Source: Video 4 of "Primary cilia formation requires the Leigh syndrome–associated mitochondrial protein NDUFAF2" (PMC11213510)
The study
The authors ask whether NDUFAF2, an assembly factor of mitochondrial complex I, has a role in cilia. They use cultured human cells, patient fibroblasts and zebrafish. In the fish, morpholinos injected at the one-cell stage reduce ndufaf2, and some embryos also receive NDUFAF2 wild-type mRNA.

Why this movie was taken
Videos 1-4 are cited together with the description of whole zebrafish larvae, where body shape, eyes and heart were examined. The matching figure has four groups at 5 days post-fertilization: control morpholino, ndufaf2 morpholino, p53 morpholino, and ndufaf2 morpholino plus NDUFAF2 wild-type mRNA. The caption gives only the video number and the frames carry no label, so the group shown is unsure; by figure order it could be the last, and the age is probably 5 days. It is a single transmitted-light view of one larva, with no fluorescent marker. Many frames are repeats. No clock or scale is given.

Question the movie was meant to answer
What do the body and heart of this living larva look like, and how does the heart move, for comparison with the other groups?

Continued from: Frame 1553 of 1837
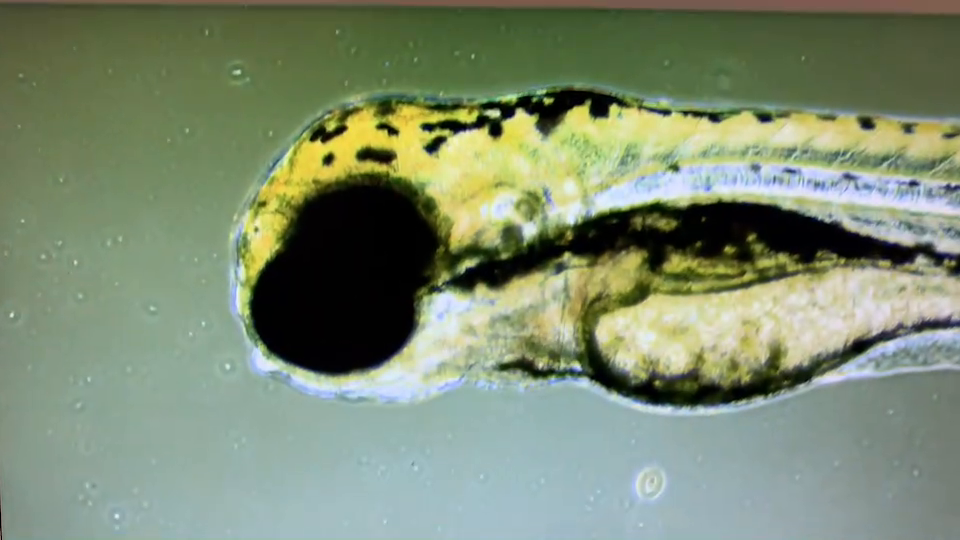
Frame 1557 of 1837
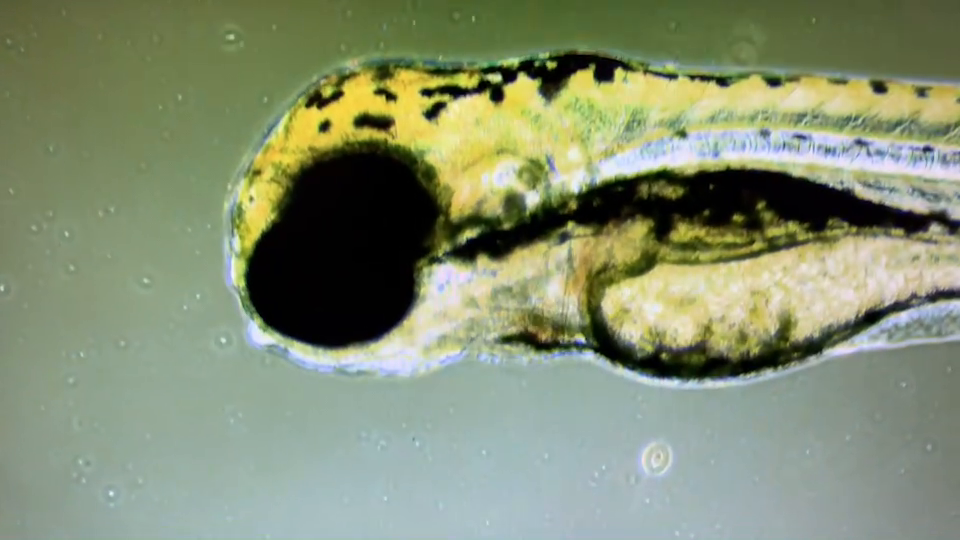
The atrium has just emptied into the ventricle. The patch beside the ventral pigment under the throat turns dark and strongly tinted with haemoglobin within four frames, while the probable atrium above it clears. The band against the yolk also looks more tinted, partly because the screen tone warms; it is better read as inflow vein than as atrium, so its deepening together with the ventricle does not contradict the chambers' alternation. At this pace ventricular filling takes about a third of a cycle or less, as expected when atrial contraction pushes the blood through.

The rest of the larva is only carried across a slightly enlarging view, along with the water particles. The gut lumen, liver or foregut, notochord boundaries and yolk keep their arrangement, so no gut wave or trunk movement is seen.

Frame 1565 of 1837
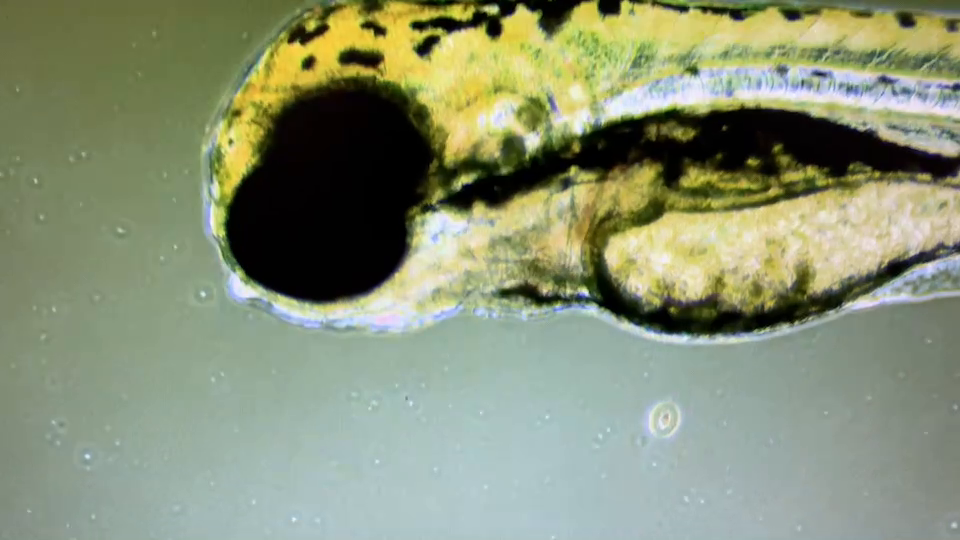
The ventricle empties. The patch under the throat, full of red cells at first, turns pale within eight frames, while the probable atrium above it darkens and gains haemoglobin tint, so blood leaves toward the gills as the veins refill the atrium. Neighbouring pigment and yolk stay sharp and change little, so this is a local change in blood and not focus or overall tone. It is the other half of the beat that filled the ventricle just before, and together they make one complete stroke. The band against the yolk stays tinted throughout, as an inflow vein would.

The walls themselves are not resolved, so the volume and force of the stroke remain unknown. The rest of the larva is only carried along with the water particles. Gut folds and lumen, notochord and yolk keep their arrangement, with no gut wave or trunk bend.

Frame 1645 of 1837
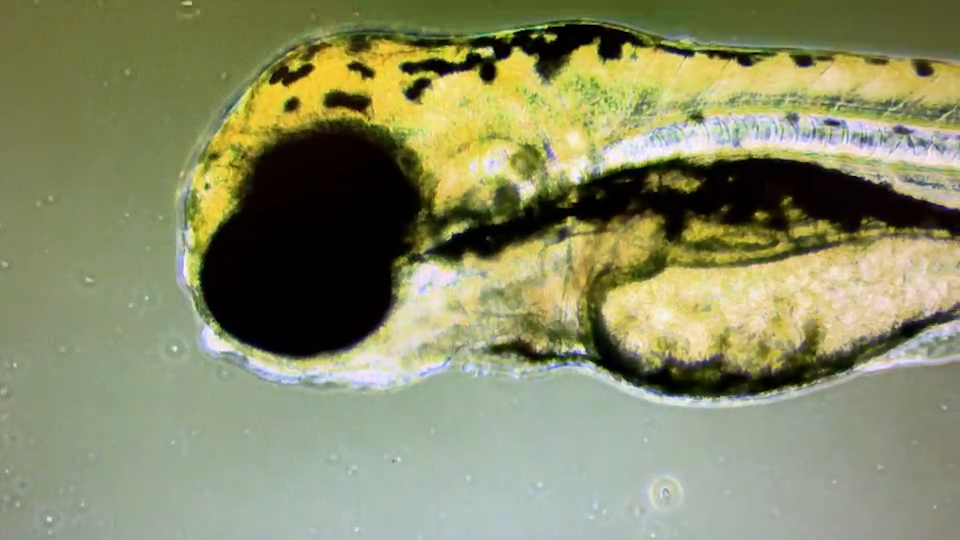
The heart runs through six regular beats, starting and ending with the ventricle pale and the atrium full. In the enlarged view the alternation is easy to see: the patch beside the ventral pigment under the throat darkens with red cells as the atrium just ahead of the yolk clears, and the two swap every 13 frames or so. The tinted band against the yolk varies mostly with screen tone, so its thinning should not be read as a beat.

The larva is otherwise at rest: its gut lumen, liver or foregut and yolk only move and enlarge with the water particles as the camera moves closer. The back of the head comes into view with a smooth outline and no obvious balloon-like swelling over the hindbrain. In other zebrafish, poor ciliary flow of brain fluid can cause hydrocephalus, so this argues against a severe form; the ventricles themselves cannot be measured here.

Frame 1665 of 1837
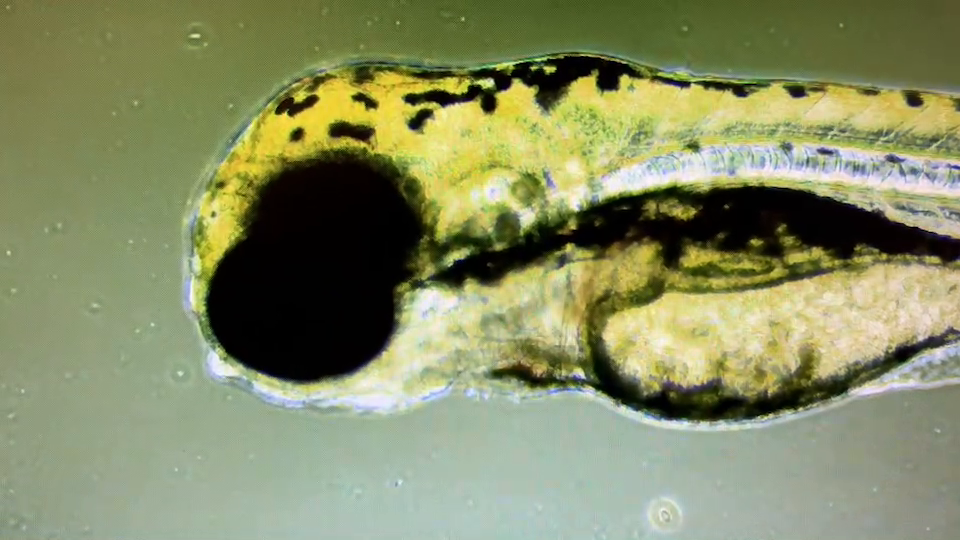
The ventricle fills, empties and fills again, one and a half beats. The patch beside the ventral pigment under the throat starts pale, darkens with red cells within four frames, pales about midway and is dark again at the end. The probable atrium above it does the opposite, full at first, cleared as the ventricle fills, full again midway and cleared at the end. Such repeated opposite changes in neighbouring patches, with the nearby pigment and yolk nearly constant, are what two chambers beating in sequence produce. The tinted band against the yolk does not follow this pattern, which again fits an inflow vein.

The interval between fillings is still about 13 frames, so the rhythm is steady, though the force of each stroke cannot be measured. The gut folds and lumen, liver or foregut, and notochord boundaries keep their shapes and are carried along with the water particles, so no peristaltic wave or trunk bend occurs.

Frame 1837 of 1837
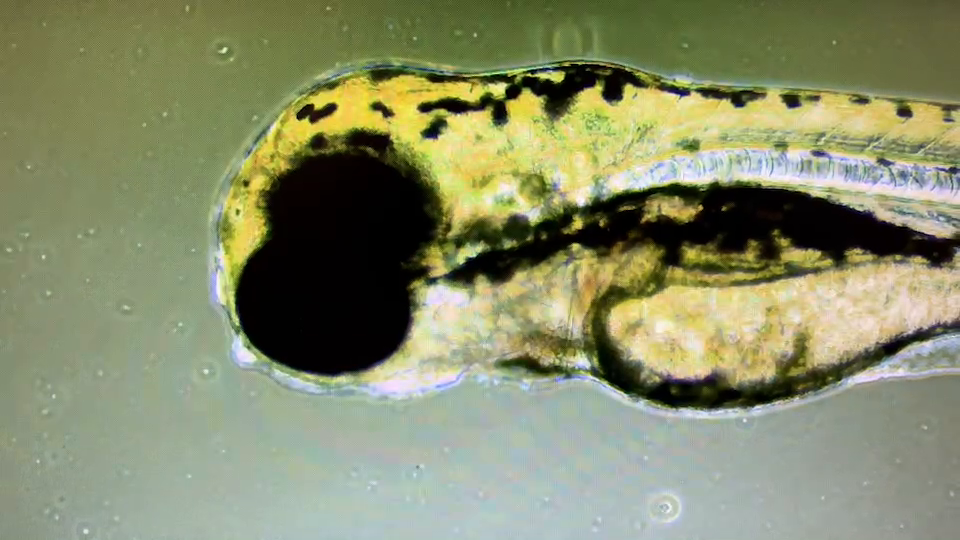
The larva rolls again, quickly this time: within about eight frames, less than one heartbeat, the two eyes overlap less, the notch between them deepens, and the upper eye closes the gap to the nearest head melanophores while those cells keep their spacing. The turn carries the fish past its starting posture, and it then creeps back slightly. Such speed would suit a brief muscle twitch under incomplete anaesthesia, but a knock or a surge of water could do the same, and no trunk bend is caught.

The heart does not pause. It makes about 13 beats in this stretch, atrium and ventricle still alternating, and their swing in darkness is as large as early in the movie.

Overall, the visible body axis, eyes and pericardium look well formed and the heart beats regularly with its two chambers in sequence. Its rate in real time and its force are not known, and this view alone cannot establish the group or a rescue.

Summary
A larval zebrafish heart draws venous blood into the atrium and drives it through the ventricle to the gills, paced by its own cells and fuelled largely by mitochondria. Here red cells absorb light, so each chamber darkens as it fills. The heart beats throughout: a patch just ahead of the yolk, probably atrium, and one under the throat, probably ventricle, fill and empty in opposite phase about every 13 frames, roughly 140 times in the movie. No beat is dropped, and the period lengthens by about 4%, from about 12.9 to 13.4 frames. The atrium begins to clear at its inlet side, as expected if the pacemaker lies there (PMC3473062). The larva otherwise rests, probably anaesthetised. Its gut makes one slow movement: the lower wall bulges toward the yolk, peaks between frames 790 and 850 and has mostly recovered by 1041. The body rolls slightly at 693, more slowly the other way between 1061 and 1105, turns gradually back with a step near 1435, and rolls quickly past its first posture between 1677 and 1685.

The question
The movie answers the question fairly well. Frames 1, 633 and 1837 show large pigmented eyes, a smooth head, a straight notochord behind its gentle arch, and no obvious pericardial swelling; the rest of the tail is out of view. The heart has two chambers beating regularly in sequence. If the movie runs at 30 frames per second, the rate is about 135-140 per minute, at the low end of reported values at 5 days (PMC2291041), but no clock is given. Stroke volume and force cannot be measured. In the paper's Video 1 a similar cycle takes about 12 frames and in Video 3 about 15, while Video 2 shows a greatly swollen pericardium and a much slower apparent cycle near 69 frames, though sampling could disguise a faster one. Video 3 also bulges under the throat. This larva is thus closer to Video 1 than to Video 2. That fits a control or a rescued fish, but also a mild knockdown, and one larva without a label cannot prove rescue.

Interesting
1. Considerable yolk remains and no inflated swim bladder is evident (frames 1, 1837). The larvae in Videos 1-3 also keep much yolk, so age or rearing may explain it better than genotype, though pigment could hide the bladder. Measure yolk area and bladder inflation daily in age-matched siblings of all groups, with oxygen consumption.

2. The gut bulges once and recovers over about 400 frames (about 600-1041), its tailward part peaking slightly earlier. This may be a slow headward contraction wave, as in other larvae (PMC11611181), or shifting contents. The movement is clear, its direction only moderately so. Film the gut for several minutes in all groups, since smooth muscle also needs mitochondrial ATP.

3. The rolls differ in speed: within about eight frames at 693 and 1677-1685, but about 40 frames from 1061. Fast ones could be twitches and the slow one passive settling or water flow. The timing is certain, the cause is not. Film embedded and free larvae at several tricaine doses with tracer beads and the tail in view, and record the heart at high speed directly from the microscope to measure stroke volume.

